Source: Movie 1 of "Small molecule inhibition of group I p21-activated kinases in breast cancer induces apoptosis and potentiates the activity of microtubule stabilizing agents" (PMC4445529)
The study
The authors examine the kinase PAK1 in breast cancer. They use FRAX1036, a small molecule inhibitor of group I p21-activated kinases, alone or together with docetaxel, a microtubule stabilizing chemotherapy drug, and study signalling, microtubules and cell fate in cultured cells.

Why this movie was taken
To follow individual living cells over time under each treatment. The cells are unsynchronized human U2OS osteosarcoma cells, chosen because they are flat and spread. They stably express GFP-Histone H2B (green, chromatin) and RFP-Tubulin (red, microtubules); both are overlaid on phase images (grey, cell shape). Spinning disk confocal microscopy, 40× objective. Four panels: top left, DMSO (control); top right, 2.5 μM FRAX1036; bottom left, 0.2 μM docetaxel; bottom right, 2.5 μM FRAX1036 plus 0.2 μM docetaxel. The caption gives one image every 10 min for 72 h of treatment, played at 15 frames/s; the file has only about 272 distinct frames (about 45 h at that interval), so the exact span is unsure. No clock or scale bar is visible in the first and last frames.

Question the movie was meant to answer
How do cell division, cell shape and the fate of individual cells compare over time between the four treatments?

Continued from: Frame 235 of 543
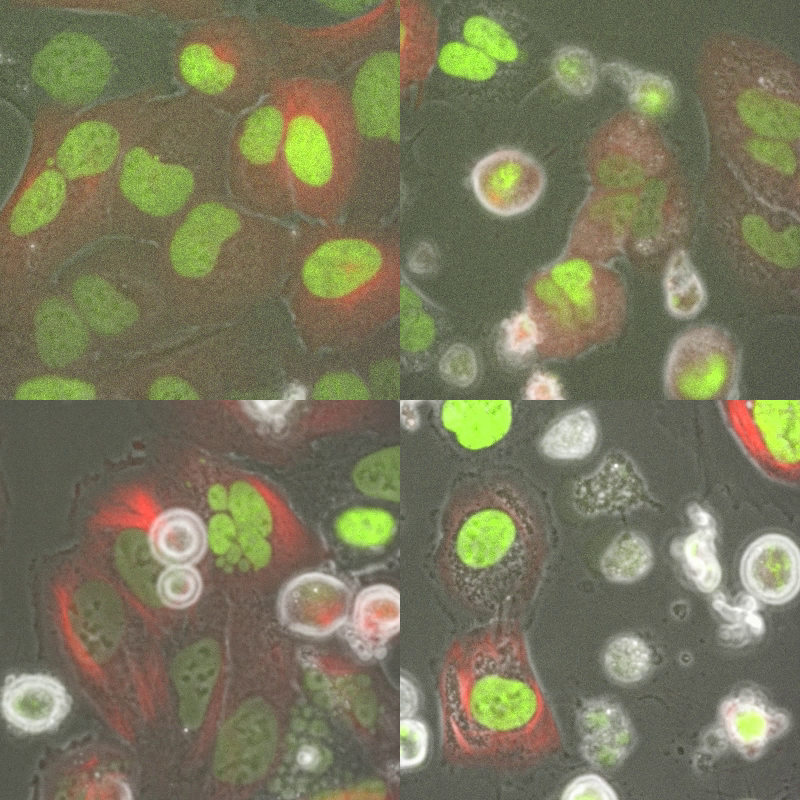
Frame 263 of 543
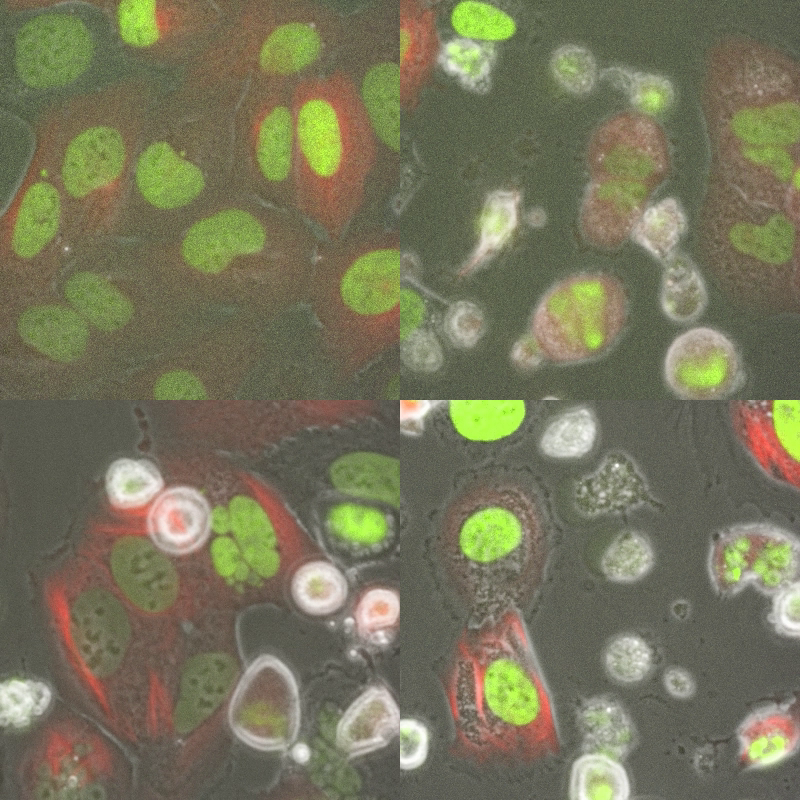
Mitotic exit under docetaxel does not guarantee survival. One flat cell with scattered nuclei contracts into a blebbing mass over about an hour and a half, probably dying after slippage, while its multinucleate neighbours persist. The long-rounded cell that blebbed becomes smooth again, then shrinks without dividing. A flat neighbour rounds up late in the interval, probably entering mitosis.

In the combination, the cell arrested for about 11 hours flattens over an hour or so into two lobes with scattered chromatin clumps, favouring slippage or failed cleavage, so FRAX1036 does not prevent that escape. The cell I read as apoptotic partly re-spreads with its H2B in several pieces and tubulin restored; a brief, abnormal mitosis now fits better, though death remains possible.

In FRAX1036 alone, the newly rounded cell shrinks and shrivels after about three hours without cleaving. One of an H2B-bright pair, probably sisters from the edge division early in the movie, suddenly blebs while the other stays flat, and the remaining daughter of the two-lobed division probably collapses too. The most recent daughters stay flat. Successful segregation therefore need not ensure survival, even many hours later. Control cells remain in interphase, still crawling.

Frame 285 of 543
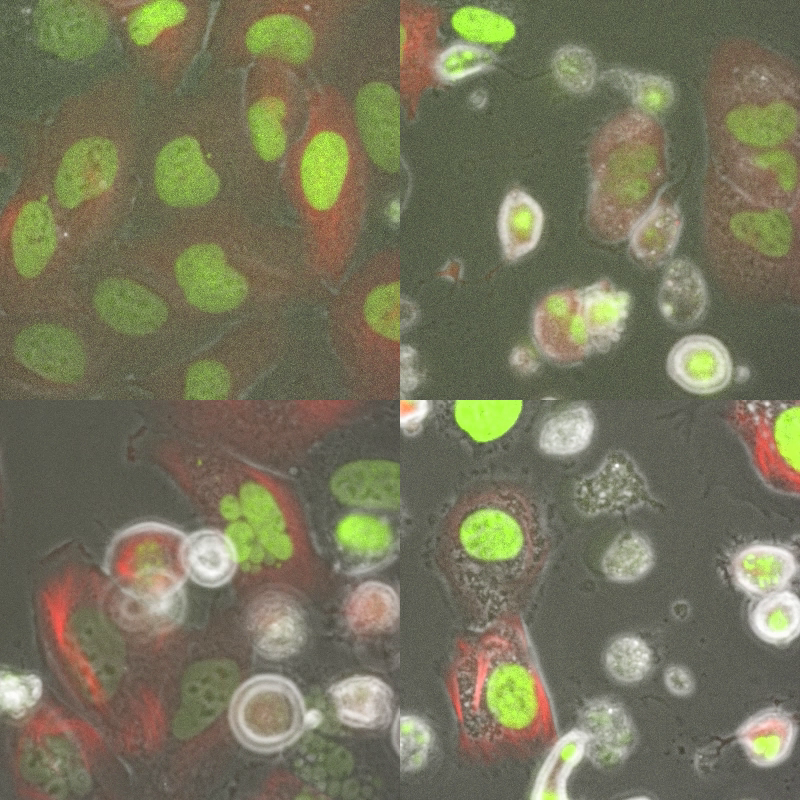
Leaving mitosis only briefly delays death in the combination. The arrested cell that flattened into two lobes holds its scattered chromatin for about another hour, then contracts within about half an hour into a phase-bright ball. It loosens a little around separate H2B pieces but does not regain its spread shape, so it is probably dying after slippage. The cell whose re-spreading I took for abnormal mitosis also shrinks again around its H2B pieces, so death regains ground. A round cell stretches into a long cylinder with separate chromatin masses, either failed cleavage or collapse. Two interphase cells stay flat.

In docetaxel alone, a bundled interphase cell rounds within about 20 minutes, its tubulin condensed around irregular chromatin, so mitotic entry is likely. The previous entrant completes rounding and stays undivided for more than two hours. A small dead cell loses phase brightness, consistent with membrane rupture, while the multinucleate cell persists.

In FRAX1036 alone, a long-stable cell with several chromatin masses blebs over part of its body, and another round cell shrinks abruptly around compacting chromatin, suggesting continuing death. Control cells remain motile in interphase.

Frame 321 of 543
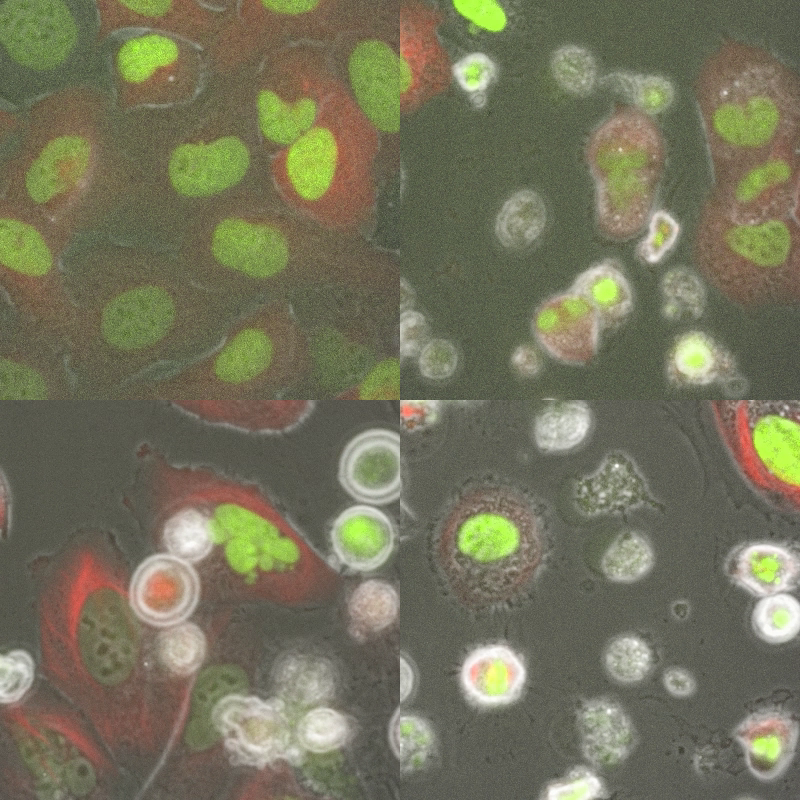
Docetaxel cells keep entering mitosis but cannot finish it. The bundled cell that was rounding completes the process and stays round for nearly five hours, tubulin concentrated centrally. A flat H2B-labelled neighbour rounds within about half an hour and stays undivided for about three hours beside another round, H2B-bright cell. Arrest eventually fails: the large cell, round for about seven hours, suddenly blebs in the last 20 minutes, probably dying, though earlier cells blebbed before slipping. The multinucleate cell survives.

In the combination, a bundled interphase cell stays flat for most of the interval, then within about 10 minutes becomes an angular, phase-bright ball, its H2B a compact bar flanked by tubulin. So fast and rough a retraction leans toward apoptotic collapse, although mitotic entry is possible. Its flat neighbour retains an intact nucleus.

In FRAX1036 alone, one shrunken cell loses its H2B and phase brightness, probably by membrane rupture, and another shrinks around condensed chromatin. The partial blebbing I assigned to one cell now looks like two adjoining cells, one dying beside a surviving multinucleate one. Control cells remain motile in interphase.

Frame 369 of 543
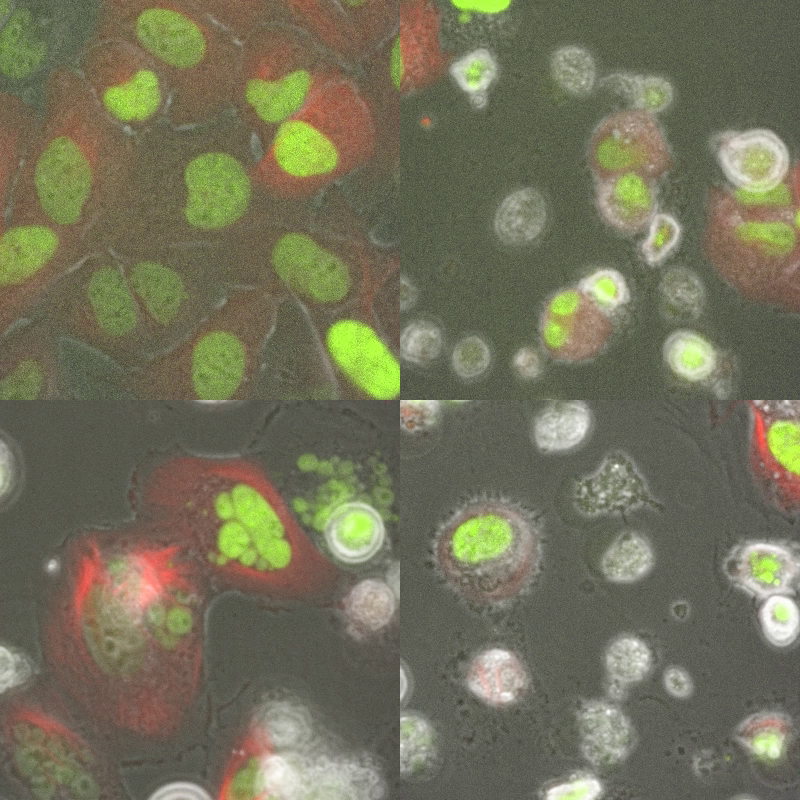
Docetaxel-arrested cells are now escaping mitosis by slippage. The cell with central tubulin, round for about seven and a half hours, blebs and then re-spreads within about two hours, with tubulin bundles and several small nuclei. A neighbouring round cell, arrested for nearly five hours, breaks into blebs and then flattens with H2B in dozens of tiny globules. That suggests envelopes closing around scattered chromosomes, though its many fragments make later death plausible. Violent blebbing can therefore be part of mitotic exit. A third cell remains round and undivided.

In the combination, the newly rounded bundled cell keeps an angular outline and compact H2B for about four and a half hours, then abruptly loses phase brightness, and its H2B fades within an hour, probably by membrane rupture. Death, either in mitosis or from interphase, now fits. Its flat neighbour contracts, leaving retraction fibres, but keeps its nucleus.

A control cell rounds, aligns its chromosomes and leaves two nuclei within about two hours; another, only partly in view, stays round for about two and a half hours and re-flattens. In FRAX1036 alone, one of the long-stable flat cells suddenly rounds, entering mitosis or dying, while the others persist.

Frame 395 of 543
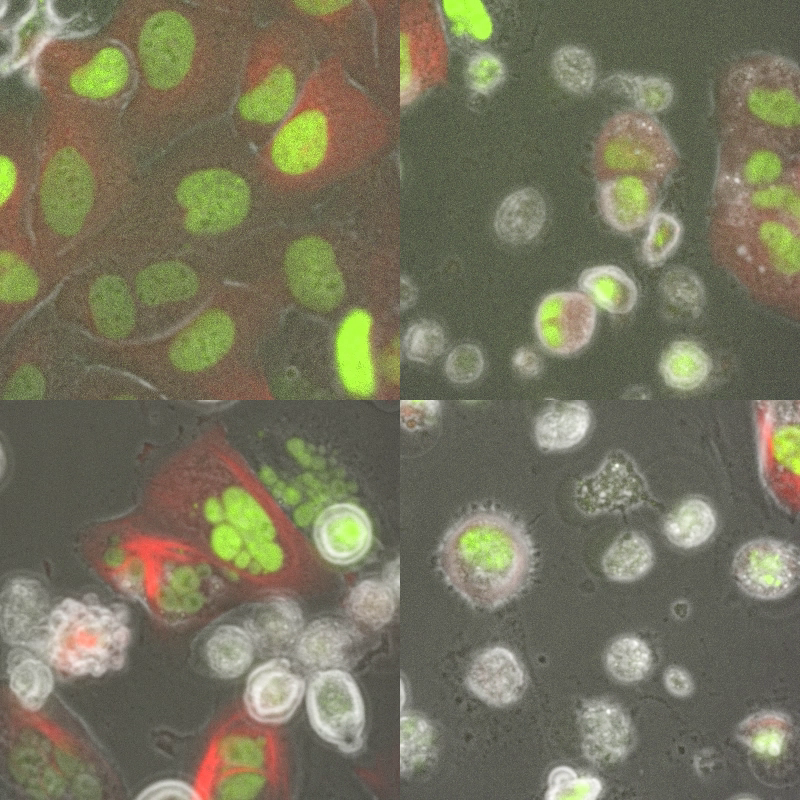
Docetaxel cells keep failing, and one apparent slipped cell proves to be two. A cell with an oval, nucleolated nucleus stays spread for about two hours, then pulls in on retraction fibres and becomes a blebbing ball around concentrated tubulin within about half an hour. Its overlapping neighbour keeps its bundles and several small nuclei, so slippage still fits that cell alone. The blebbing cell probably dies, from interphase or soon after mitotic entry. A loose clump of H2B-poor round cells drifts in, as expected of dead cells that have lost adhesion.

In the combination, the contracted cell rounds further and its smooth H2B breaks into coarse clumps over the last hour and a half, consistent with mitotic entry, though apoptotic condensation is possible.

In FRAX1036 alone, the recently rounded cell cleaves a little over an hour after rounding, with a bar of H2B in each half, and re-spreads within the next hour as two nuclei. Chromosome segregation is therefore still possible after about 50 hours of PAK inhibition.

Most control cells remain in interphase, but one at the edge, probably the one that had re-flattened, collapses into ragged blebs within about half an hour, suggesting background death.

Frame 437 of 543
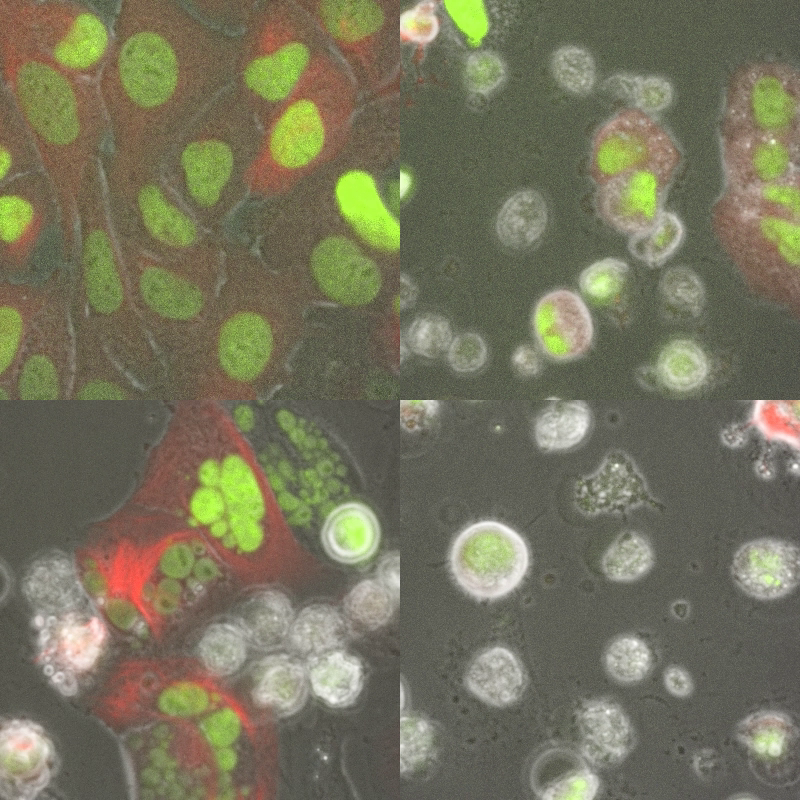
Control cells still divide, while the combination has lost its last visible spread interphase cell. The control cell with a notched nucleus stays flat for about two hours, rounds up and cleaves within the next hour, and its two daughter nuclei then spread apart, so that nuclear shape does not block segregation.

Under the combination, the contracted cell sheds its retraction fibres and becomes a smooth ball, but its H2B grows more even with no plate or cleavage. That weakens mitotic entry, favouring detachment and dying. A tubulin-bundled cell at the edge collapses within about 20 minutes, at about 56 hours, and sheds blebs around concentrated tubulin, probably apoptosis.

In docetaxel alone, slippage continues: a cell at the edge, round for hours, re-spreads with dozens of micronuclei. Earlier slipped cells stay flat, the one with tiny globules now holding many discrete rounded micronuclei and its neighbour's small nuclei enlarging, as expected of interphase re-entry. Another flat micronucleated cell, however, collapses into blebs at the end. The blebbing cell turns smooth and round for about two hours, then blebs again without recovering.

In FRAX1036 alone, one flat cell collapses into blebs within about 40 minutes; the multinucleate group persists.

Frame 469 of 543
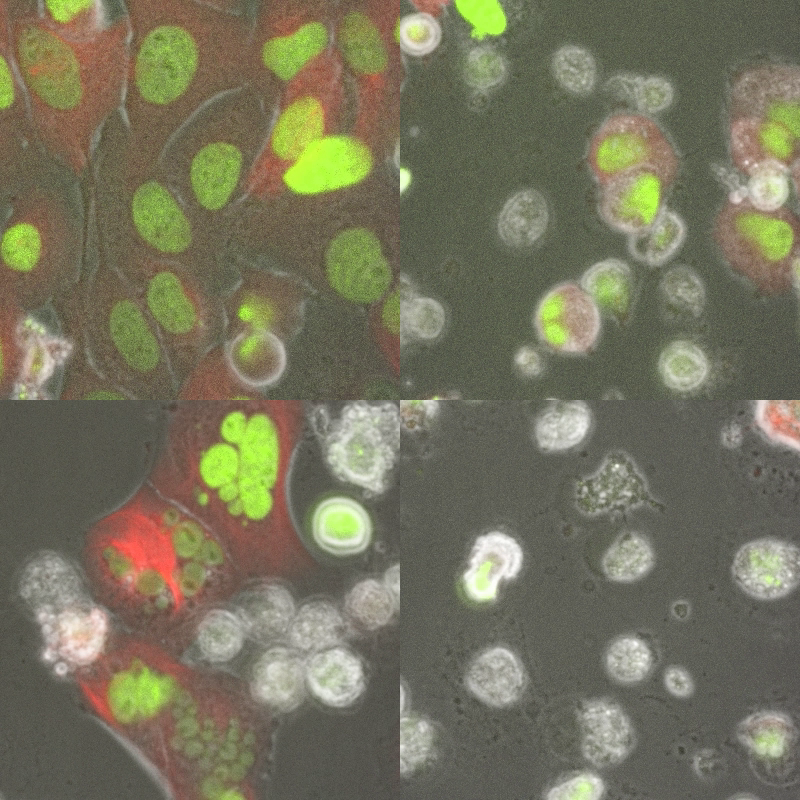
Slipping out of mitosis is again proving only a temporary rescue under docetaxel. A flat cell with dozens of micronuclei retracts within about half an hour and becomes a persistently blebbing ball, its H2B signal reduced to a small bright focus. It probably dies from a genome divided among too many nuclei to function. Other multinucleate cells keep their tubulin bundles, and an H2B-bright round cell, rounded for more than 20 hours, remains undivided.

In the combination, the smooth round cell shrinks abruptly around compact H2B, blebs, then becomes two-lobed and kidney-shaped without re-spreading. This supports detachment followed by apoptosis rather than division.

A control cell stays flat for about two hours, rounds, then cleaves about an hour and a half later with H2B on both sides; one daughter flattens while the other is still round. Another control cell at the edge collapses into blebs, a background death.

In FRAX1036 alone, a blebbing round body appears within the stable multinucleate group, between an upper and a lower part. That suggests adjoining cells, one perhaps dying, although the body could have drifted in.

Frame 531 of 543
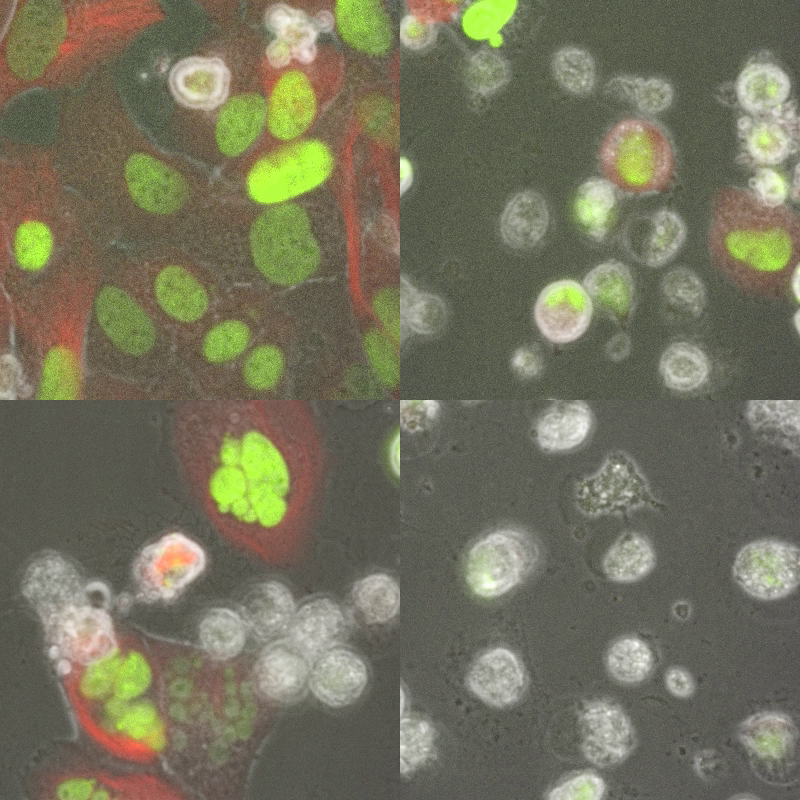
Death now dominates the treated cells, while control cells keep dividing. In docetaxel alone, a slipped cell with thick tubulin bundles and many micronuclei collapses within about 20 minutes into a blebbing body with concentrated tubulin and little H2B, and never re-spreads, probably apoptosis in interphase after slippage. Other multinucleate cells stay flat, so slipped cells die asynchronously. An H2B-bright round cell never cleaves in about 30 hours before leaving view.

In FRAX1036 alone, the lower of two touching cells shrinks, then swells and dims, consistent with membrane rupture. The multinucleate group proves to be separate cells: two upper ones, probably the sisters born from the cleavage at about 50 hours, collapse abruptly into bright bodies around compact chromatin about three hours apart, while their lower neighbour stays spread.

In the combination, the kidney-shaped cell abruptly loses phase brightness and its H2B blurs, supporting apoptosis then rupture; no spread cell remains.

Both control daughters flatten, with a tiny H2B dot nearby, perhaps a micronucleus. Another control cell apparently rounds, then blebs and probably dies, so background death continues.

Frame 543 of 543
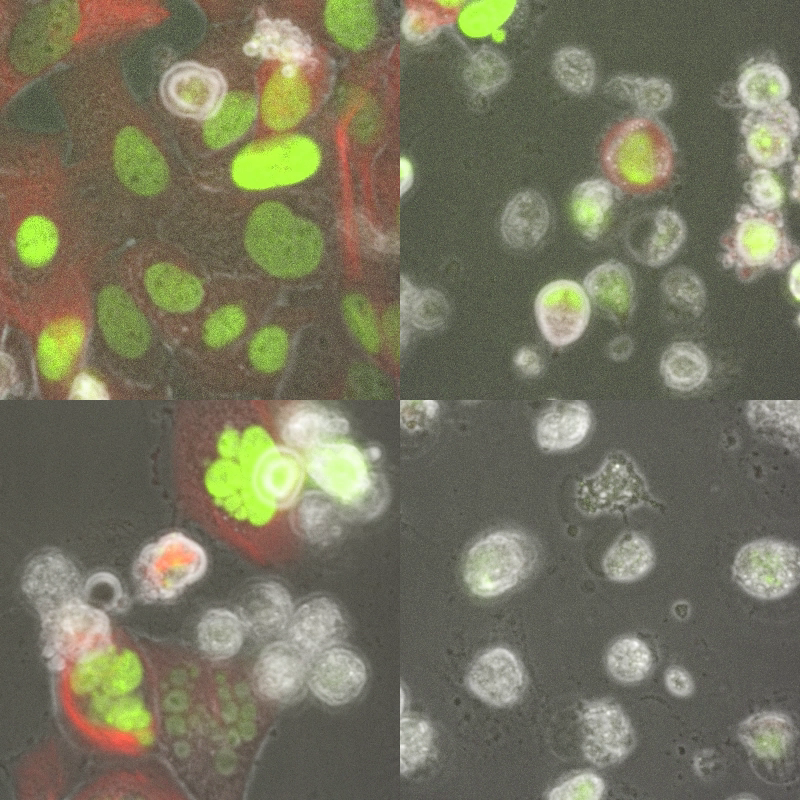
PAK inhibition alone claims another cell. The FRAX1036 cell I described as the spread lower neighbour stays flat for about 50 minutes, then within a single imaging step retracts into a ball of condensed H2B, its tubulin pushed out into many blebs. Going straight from a spread shape to blebbing suggests apoptosis from interphase, probably driven by actomyosin contraction, though a very brief mitosis cannot be excluded. One nearby tubulin-positive cell keeps a broad nucleus and is still intact.

In docetaxel alone, a loose clump of rounded cells, one H2B-bright, drifts onto a flat multinucleate cell. That cell does not react and two others keep their separate nuclei, so some slipped cells outlive the recording. The combination is static: its pale, round bodies show little H2B and no recovery, as expected of dead cells.

Control cells remain spread, motile and in interphase with smooth nuclei, although one blebbing cell disperses further and a bright body of unclear fate appears at the edge.

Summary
Dividing cells rebuild their microtubules into a spindle and leave mitosis once chromosomes are attached, while PAK signalling helps control adhesion and cell shape. The file holds about 434 distinct images, so at 10 min each it spans the full 72 h (about 8 min per movie frame), apart from a probable pause near 19 h. Control U2OS cells stay spread and motile and divide repeatedly, mostly within one to two hours, with a few background deaths.

Docetaxel bundles interphase tubulin by about 2 to 4 h. Cells that enter mitosis stay round for many hours (about 4 to 13 in the cells followed), probably held by the spindle checkpoint, then die or slip into flat multinucleate cells, first seen at about 11.5 h. Some slipped cells die later, but several remain at 72 h.

Under FRAX1036 alone, cells segregate chromosomes and cleave (about 10, 17, 27 and 50 h), but others shrink and bleb from about 16 h, daughters of completed divisions among them, and most have died by 72 h.

Combination-treated cells still form bundles and enter mitosis, but they die after rounding or directly from a flat state. The last visible spread interphase cell has gone by about 56 h, and only pale, static remnants are left.

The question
The movie answers this partly. Controls divide, spread and mostly survive (frames 97–207, 329–345, 418–471). Docetaxel prevents normal division, giving prolonged rounding, then death or multinucleate survival (97, 201, 235, 369, 543). FRAX1036 permits division (75–89, 129–143, 195–207, 365–381) but leads to progressive shrinkage and death, often hours after division (185, 257, 495–543). The combination gives the most complete loss: undivided rounded cells, brief escape followed by collapse (249–285), interphase-like collapse (235, 320, 421), and no spread survivors (437–543). The ranking of outcomes is clear in these fields. Synergy is not shown, because FRAX1036 alone is also highly lethal here and each treatment has one small field with drifting cells. Death type and fate frequencies need markers and counts.

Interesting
First, FRAX1036 alone kills cells that look flat and in interphase, sometimes within one imaging step (138, 538), and several of them appear to be daughters of divisions that segregated their chromosomes 7 to 20 or so hours earlier (185, 257, 495, 519). This points to loss of adhesion or survival signalling more than to a blocked spindle, or to off-target toxicity. Another group I PAK inhibitor, IPA-3, induces death and alters adhesion in leukaemia cells [PMC3963893]. I am confident of the collapse but not its cause. PAK1/PAK2 knockdown, rescue with inhibitor-resistant PAK, and caspase and adhesion reporters would separate these.

Second, multinucleate slipped cells persist for many hours under docetaxel, whereas the combination's escaping cell stayed re-flattened for only about an hour and a half before contracting (257–275). PAK activity may support survival or re-spreading after slippage. In other epithelial cells, Pak1/2 depletion lets cells escape arrest by an Eg5 inhibitor [PMC4490568], but this one cell was arrested for about 11 h, so no easier escape is evident. Confidence is low. Forcing mitotic exit with a CDK1 inhibitor, with and without FRAX1036, and tracking survival would test this.

Third, some docetaxel-arrested cells bleb violently yet re-spread with many nuclei (69–97, 175–201, 333–369), so blebbing may reflect cortical contraction during mitotic exit. I am fairly confident that blebbing is reversible, less so about the mechanism. Cyclin B and caspase reporters, with ROCK or myosin inhibition, would test it.

